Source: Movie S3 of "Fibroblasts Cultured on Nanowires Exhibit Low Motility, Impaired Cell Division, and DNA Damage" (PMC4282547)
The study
The authors culture L929 mouse fibroblasts, an immortalized cell line, on vertical gallium phosphide (GaP) nanowires of three lengths and on flat controls (polystyrene and plain GaP), and examine how the substrate affects cell behaviour.

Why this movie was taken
It is one of a set of live recordings comparing substrates; this one shows cells on short nanowires (1.5 µm long, randomly positioned, about 1 per µm²). Cells adhered for 24 h before filming. Imaging is label-free phase holographic microscopy (633 nm laser), in a 37 °C incubator, with images captured at 1 min intervals according to the methods; the file may not show every one. There is a single panel. The grey-to-green scale at left gives cell thickness, from -2.75 to 11.86 µm, with green the thickest; it is not a fluorescent marker. A clock in minutes is printed (0 to 1491 min), and a length scale in µm is at the top. Individual nanowires are not labelled in the frames.

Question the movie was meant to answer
How do the cells behave on this substrate over about a day, in terms of movement, shape, division and number?

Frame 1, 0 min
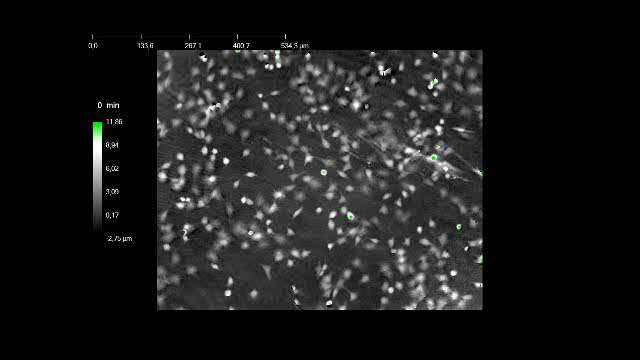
The system is a sparse population of L929 fibroblasts living on a bed of upright GaP nanowires. At about one wire per µm², a cell roughly 20 µm across meets hundreds of tips. On flat substrates, fibroblasts adhere through integrin-based contacts, push out actin-driven lamellipodia, pull up their rear by myosin contraction, and round up to divide. Wires 1.5 µm long could alter where adhesions form, how far the membrane sinks between the tips, and how easily cells crawl or complete cytokinesis. The movie tests this over about a day, with optical thickness separating spread from rounded cells.

After 24 h of adhesion, several hundred cells are attached and unevenly distributed, with crowded patches beside open substrate, so the culture is subconfluent and has room to migrate and grow. Many cells are low and diffuse, consistent with spreading; others are compact, and some are triangular or spindle-shaped with tapered processes, suggesting they have polarised. A few are round and reach the top of the thickness scale; these could be mitotic, loosely attached or dying, and only their next steps will tell. The long straight streaks at right may be stretched cells or substrate defects. Movement and division cannot be judged from one frame.

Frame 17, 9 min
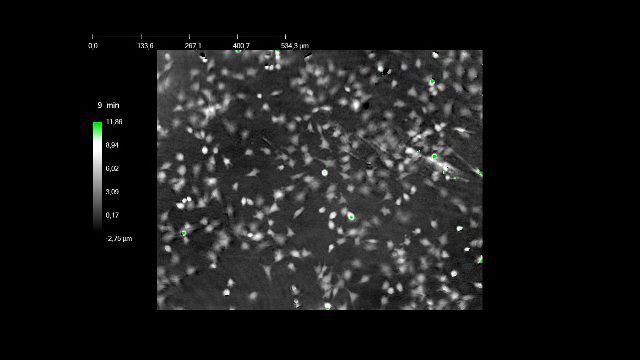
Over these nine minutes the fibroblasts mainly rework their edges while staying anchored: most keep their positions and neighbours, so net crawling is small on this timescale. Some adjust their shape. One compact cell left of centre becomes more angular with a short tapered process, and a nearby spindle becomes more triangular. Local protrusion with uneven adhesion and actomyosin tension would probably produce this, though the wires' contribution cannot be separated here.

Rounded bodies in the upper-right clusters rearrange by several micrometres, more than most spread cells, which suggests weaker anchorage. Two isolated round cells fall below the top of the thickness scale but stay round, and one near the centre does not widen lastingly as a flattening cell would, so they remain rounded; neither divides or respreads. A dark disc replacing one rounded body probably reflects failed phase reconstruction rather than cell loss. The straight streaks keep their course, favouring substrate defects with cells beside them. No division is clear.

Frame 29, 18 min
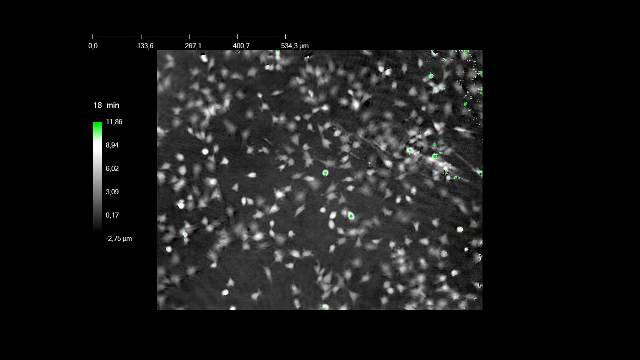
The fibroblasts keep remodelling in place, and several now draw in rather than spread. A spindle cell left of centre shortens its tapered processes and becomes compact and optically thicker, mostly in the last few minutes, while a large Y-shaped cell near the bottom narrows as its side arms withdraw. Probably adhesions at the tips are releasing while myosin pulls the cortex inward. Other cells become more angular, so retraction is not population-wide, and most still hold their positions.

Beside the long defect, a bright compact cell rounds up progressively and its centre reaches the top of the scale. That could be mitotic entry, or detachment. The isolated round cell near the centre thickens again while staying round, so it is holding its rounded state rather than spreading. No division is clear.

The dark disc above the crowded patch flips bright and back, supporting phase failure, as does the sudden speckle in the upper-right corner, so cell thickness there is unreliable.

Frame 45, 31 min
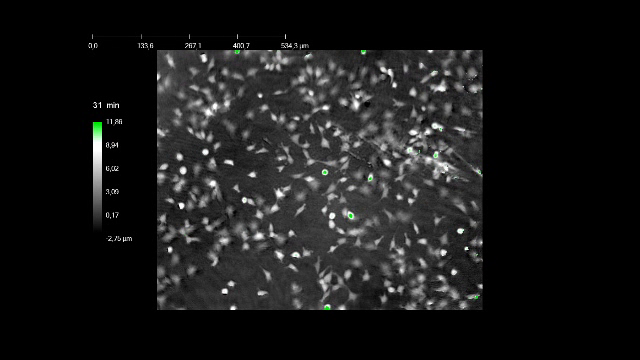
The fibroblasts keep cycling between contraction and protrusion, mostly without leaving their places. A compact, lens-shaped cell left of centre pushes out pointed corners by 25 min, then partly draws them in, so its contracted state was reversible, as expected if actin-driven protrusion and myosin tension alternate around changing adhesions. Its triangular neighbour draws in by about 21 min, then lengthens into a short bar. That could be repolarisation or anaphase elongation, but no furrow shows, so division is unproven. In the upper-right cluster, bodies that were round at 9 min stretch into tapered, angular cells by 28–31 min, so rounded cells can rebuild anchorage on the short wires.

Others round up. A triangular cell near the lower left becomes a compact disc, one of a close pair left of centre rounds by 31 min, and a thick body appears just below the end of the defect after 25 min. Mitotic entry or adhesion loss fits each. The two isolated thick cells near the centre stay round and undivided at 31 min, which still does not separate prolonged mitosis from poor attachment or death.

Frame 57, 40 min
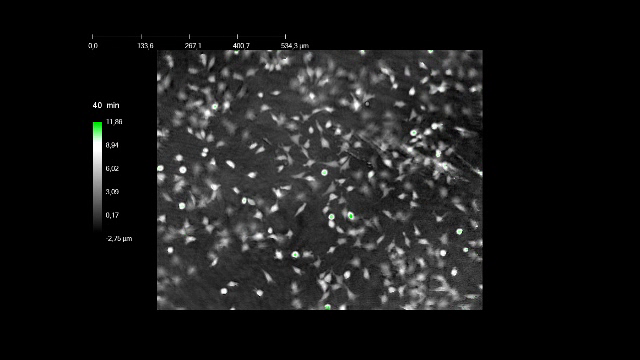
The first convincing division appears. A round fibroblast in the open area toward the left, single at 31 min and apparently still single at 34, is two smaller, touching round bodies by 37 min and stays paired at 40. This rapid split of one body in place fits cytokinesis, in which an actomyosin ring pinches the cell in two, so a fibroblast on short wires can apparently get at least this far. Respreading of both daughters would be needed to show that the division succeeded.

The short bar nearby has become a single tapered lens, which favours repolarisation over the anaphase I considered. Near the bottom, a tapered cell draws in to a disc by 37 min, and the thick body below the defect loses height without dividing, so rounding does not always mean imminent division. Several round cells gain thickness together, but a shift in focus or phase baseline could contribute. The two isolated thick cells remain undivided, and most spread cells keep their places.

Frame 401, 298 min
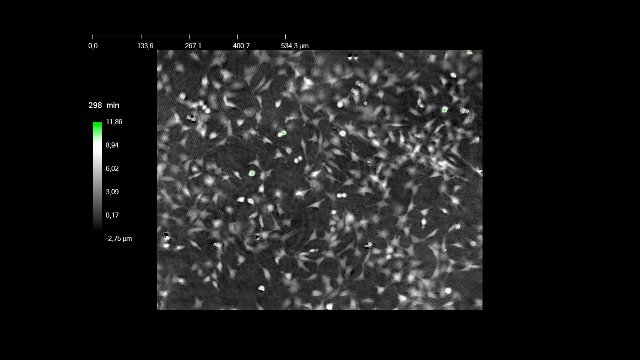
The fibroblasts are now cycling through division, and some daughters respread, which was the missing test of success. The pair formed at 37 min flattens into two angular cells by about 78 min. One of the two isolated thick cells near the centre proves mitotic: it lengthens at 55 min and is a pair by 61, and one daughter spreads from about 84 min while the other is still round at 145. It had been round since at least 0 min, so its mitosis was long. The second thick cell instead draws out into an undivided lens by about 133 min, fitting transient rounding.

Right of centre, a cell is round at the top of the thickness scale from about 263 to 278 min, splits in place by 284, and its daughters separate slightly, fitting mitotic rounding followed by cytokinesis. Two others become pairs by about 266 and 290 min. Nearer the lower right, round daughters present at 253 min turn angular by 284–287, as expected when integrin adhesions and actin protrusion recover.

The population is denser than at 40 min, probably mainly through division, though immigration cannot be excluded. Many cells are more stretched and branched, with concave edges, suggesting actomyosin tension between few anchored points. Irregular speckled bodies could be dying or loosely attached cells, but phase errors distort them.

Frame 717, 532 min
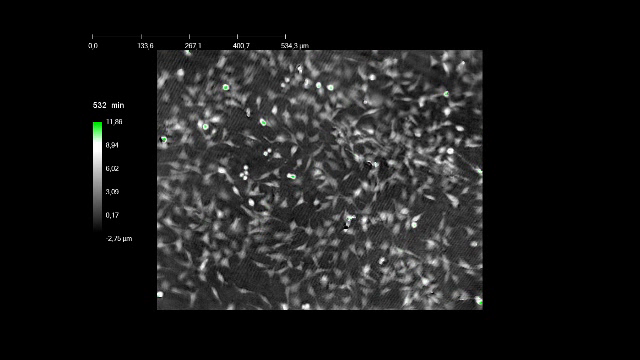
The fibroblasts are dividing faster than they leave the field, so the layer looks denser than at 298 min, with fewer open gaps; unseen immigration may contribute. In the open area left of centre, one cell stays round at 488–504 min and is a pair by 511. A neighbour stays round at 488–511 and splits by 517. Being round for at least 16–23 min before an abrupt split fits mitosis ending in cytokinesis.

Beside them, a cluster of four small round bodies arises from two adjacent divisions. A round cell splits by about 499 min, touching a tapered neighbour; that neighbour then rounds up by about 511–520 and splits in its turn by 523–526. Each cell makes only two daughters, so this is not a multipolar division.

Below the crowded band, a pair of round daughters flattens between about 507 and 532 min, so readhesion can be quick. Nearby, one of two tapered cells rounds by 517 and stays undivided. A thick body at upper right turns irregular without dividing, perhaps dying or detaching. Most spread cells barely travel between 488 and 532 min.

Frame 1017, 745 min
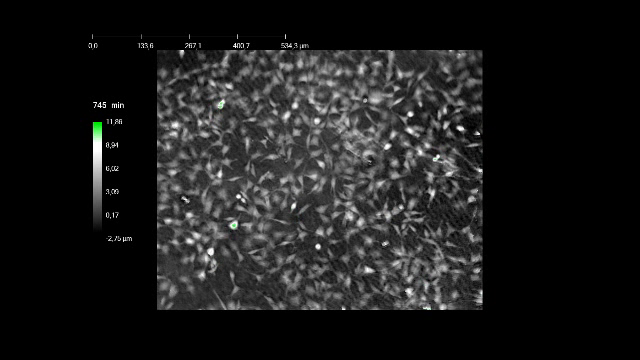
The fibroblasts are still completing division and returning daughters to the adherent layer, which looks more crowded than at 532 min, though open patches remain toward the lower right and influx is not excluded. Beside the long defect, a cell stays round at 703–721 min and becomes a pair by 724–727; another at upper left splits by 712.

Round pairs in the lower-right open area, near the bottom and at upper right lower and spread between about 715 and 742 min. Daughters on short wires can therefore probably rebuild adhesions within tens of minutes. Recovery is uneven: left of centre, a spindle cell rounds at 593 min and splits by 614, a normal-looking passage of about 20 min, yet both daughters are still small and round at 745, some 130 min later. Delayed adhesion or poor viability could explain it.

Rounding has other outcomes: a spindle cell near the centre draws in and thickens around 724–733 min, then relaxes undivided, fitting transient contraction. Two small rounded cells become irregular and speckled, suggesting blebbing or death, although phase errors and division remain possible.

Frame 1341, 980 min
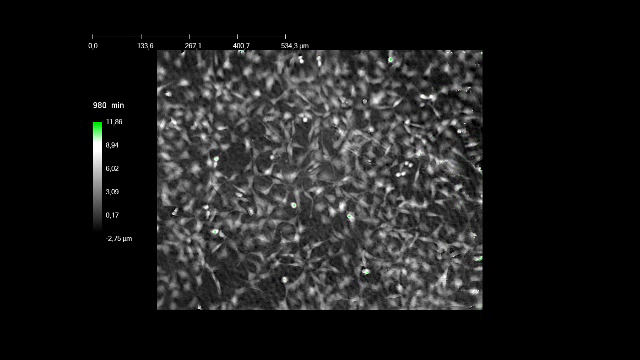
The fibroblasts keep cycling, and one cell now shows the whole passage into and through division. Right of centre, below the long defect, it is lens-shaped at 931 min, draws into a thick round body by 937–943 and is a pair by 955. That takes about 20 min, as expected when mitotic adhesion loss and cortical stiffening are followed by ring constriction. Its neighbour, round from 943 to 960, is a clear pair by 974. Both pairs are still round at 980, so respreading is untested. In the lower central area, an earlier pair flattens between about 943 and 968. The slow pair left of centre, round since 614 min, finally turns slender by about 830, so those daughters were delayed rather than dead.

Not every rounded cell progresses. Near the centre, a spindle cell rounds abruptly at 840 min and is still round and undivided at 980, about 140 min later, so mitotic delay, poor attachment or death are all possible. A second thick cell rounds by 825, becomes two-lobed by 843–850 and then stays a thick, lopsided body, fitting a division whose products fail to separate or respread.

The layer is somewhat denser than at 745 min, with stretched cells forming a loose network around remaining gaps, probably through continued division. Speckle at the right edge at 968 min clears quickly, so it is phase failure.

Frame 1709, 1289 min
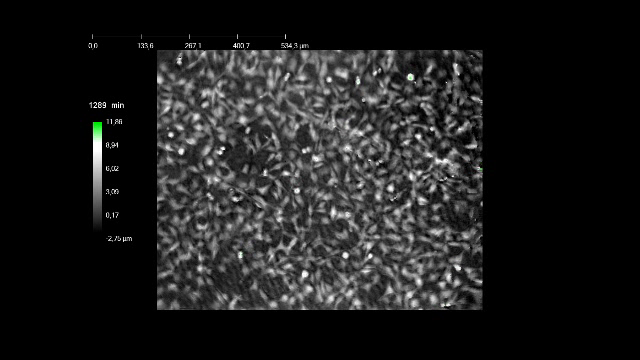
The fibroblasts now cover most of the surface and keep dividing. Since 980 min the loose network has become a more crowded layer with smaller gaps, probably because proliferation outpaces loss, although unseen influx is possible. Average cell footprint does not clearly shrink, so the layer closes mainly by adding cells to open ground. Crowding has not shut down mitosis. Around the remaining open area left of centre, one round cell splits at 1271–1274 min, and two others, to its right and below it, become pairs by about 1283–1286. The cell near the centre that stayed round before 980 splits at about 1055, some 215 min after rounding, so mitosis there was greatly prolonged; its products are irregular and lost from view by about 1125.

Toward the lower right, a spread cell thickens from about 1265 min into a smooth round body, still undivided at 1289. Nearby, a round pair formed at about 1231 min recovers asynchronously: one sister flattens around 1274–1277 while the other stays round, so the two re-form adhesions at different rates.

Below the long defect, an elongated cell rounds by 1265, then turns irregular by 1274–1280 and speckled by 1289. That fits blebbing or death better than a clean division, but phase errors remain possible. Spread cells mostly keep their neighbours between 1244 and 1289 min.

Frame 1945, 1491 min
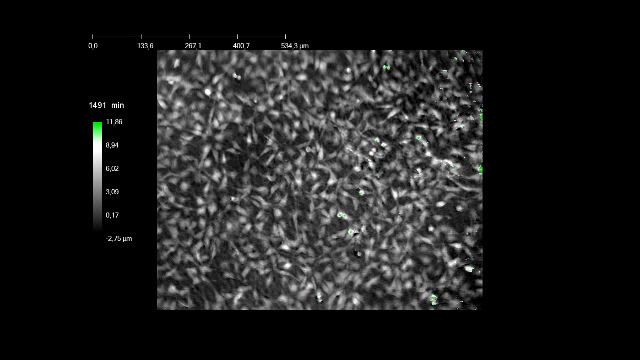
The fibroblasts end the day as a crowded, almost continuous layer that still divides, so contact with neighbours has not stopped the cell cycle. Small gaps remain between cells. Right of centre, beside the long defect, a round cell at the top of the thickness scale at 1432–1444 min is a pair by 1449. Just below it, another stays round at 1458–1476 and splits by 1482, as expected of cytokinesis. Further below, a tapered cell draws in and is round by about 1479–1491, perhaps the next to enter mitosis. The first pair is still round at 1491, at least 42 min after splitting, so readhesion there is slower than in some earlier pairs; crowding or poor viability could explain this.

The open area left of centre now holds more slender, tapered cells, probably through division and local spreading. Small speckled bodies beside the dividing cells could be blebbing or dying cells, but the late speckle at the right edge is phase failure.

Over the day, these cells mostly stay near their neighbours, remodel and multiply on short wires. Without the flat controls, this movie alone cannot show whether the wires slow crawling or alter division.

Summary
L929 fibroblasts on short nanowires keep changing between a spread, adherent state and a rounded one. Integrin adhesions, actin protrusion and myosin contraction probably drive this, although none is labelled. At 0 min the layer is patchy and covers about a third of the field. Over the first 40 min, cells extend and withdraw processes almost in place, and one round cell becomes a pair at 34–37 min; its daughters spread by about 78 min.

Divisions recur through the day: at least 60 round cells visibly become pairs. One cell passes from lens-shaped to round to a pair within about 24 min (931–955). Many daughter pairs flatten within tens of minutes, but one stays round from 614 to about 820 min before spreading. Some round cells relax undivided or turn irregular and perhaps die. The layer is a loose network at 980 min and crowded, almost continuous, by 1491, so gain exceeds loss, probably mainly through division.

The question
Number and division: detectable bodies rise from roughly 300–330 to 490–550, and cover from about 35% to 60%. The count misses overlapping cells, and influx is not excluded. Counts rise more in the flat-control movies (about 2.5-fold on plain GaP, 3.3-fold on polystyrene), but those start two to three times sparser, so the rates are not directly comparable.

Shape: cells go from compact or spindle-like to branched, then crowded; average footprint does not clearly shrink.

Movement: cells jostle but travel little. Median net displacement over 45 min falls from about 6 µm in the first third to 4 µm in the last. The same tracking gives about 17–23 µm on plain GaP, 6 µm on polystyrene and under 2 µm on long wires. So short wires hold cells far more than plain GaP but do not immobilise them. Tracks are short and favour slow cells, and density differs between movies. Nuclei are not visible, so whether cytokinesis is complete remains open.

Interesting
1. Motility depends on more than having wires. Cells on short wires move about a quarter as far as on plain GaP, yet early on about as far as on polystyrene. In other work, L929 cells on 4 µm GaP wires at the same density were immobile (PMC4686997). Wires of 1.5 µm may catch the cell only partly, while surface chemistry and crowding also matter. The plain GaP difference is fairly secure; its cause is a guess. Density-matched cultures with adhesion markers would test it.

2. Daughters recover unequally. After a split at about 58 min one sister spreads by 84 while the other is round at 145; another pair splits at 1231 and one sister flattens at 1274–1277 while the other stays round. Both daughters of the 614 min division took about 200 min yet did spread, so delay need not mean death. Local wire contacts or damage could delay readhesion; the asymmetry is secure, its cause is not.

3. Some mitoses are prolonged or fail. One cell is round from 840 min and splits only at about 1055, against about 20 min for others; a neighbour becomes two-lobed by 850 and never clearly separates. More multinuclear cells have been counted on wires of this density (PMC4686997), which would fit impaired division. These are single cells here and may be sick; histone and tubulin imaging, compared with flat GaP, would decide.

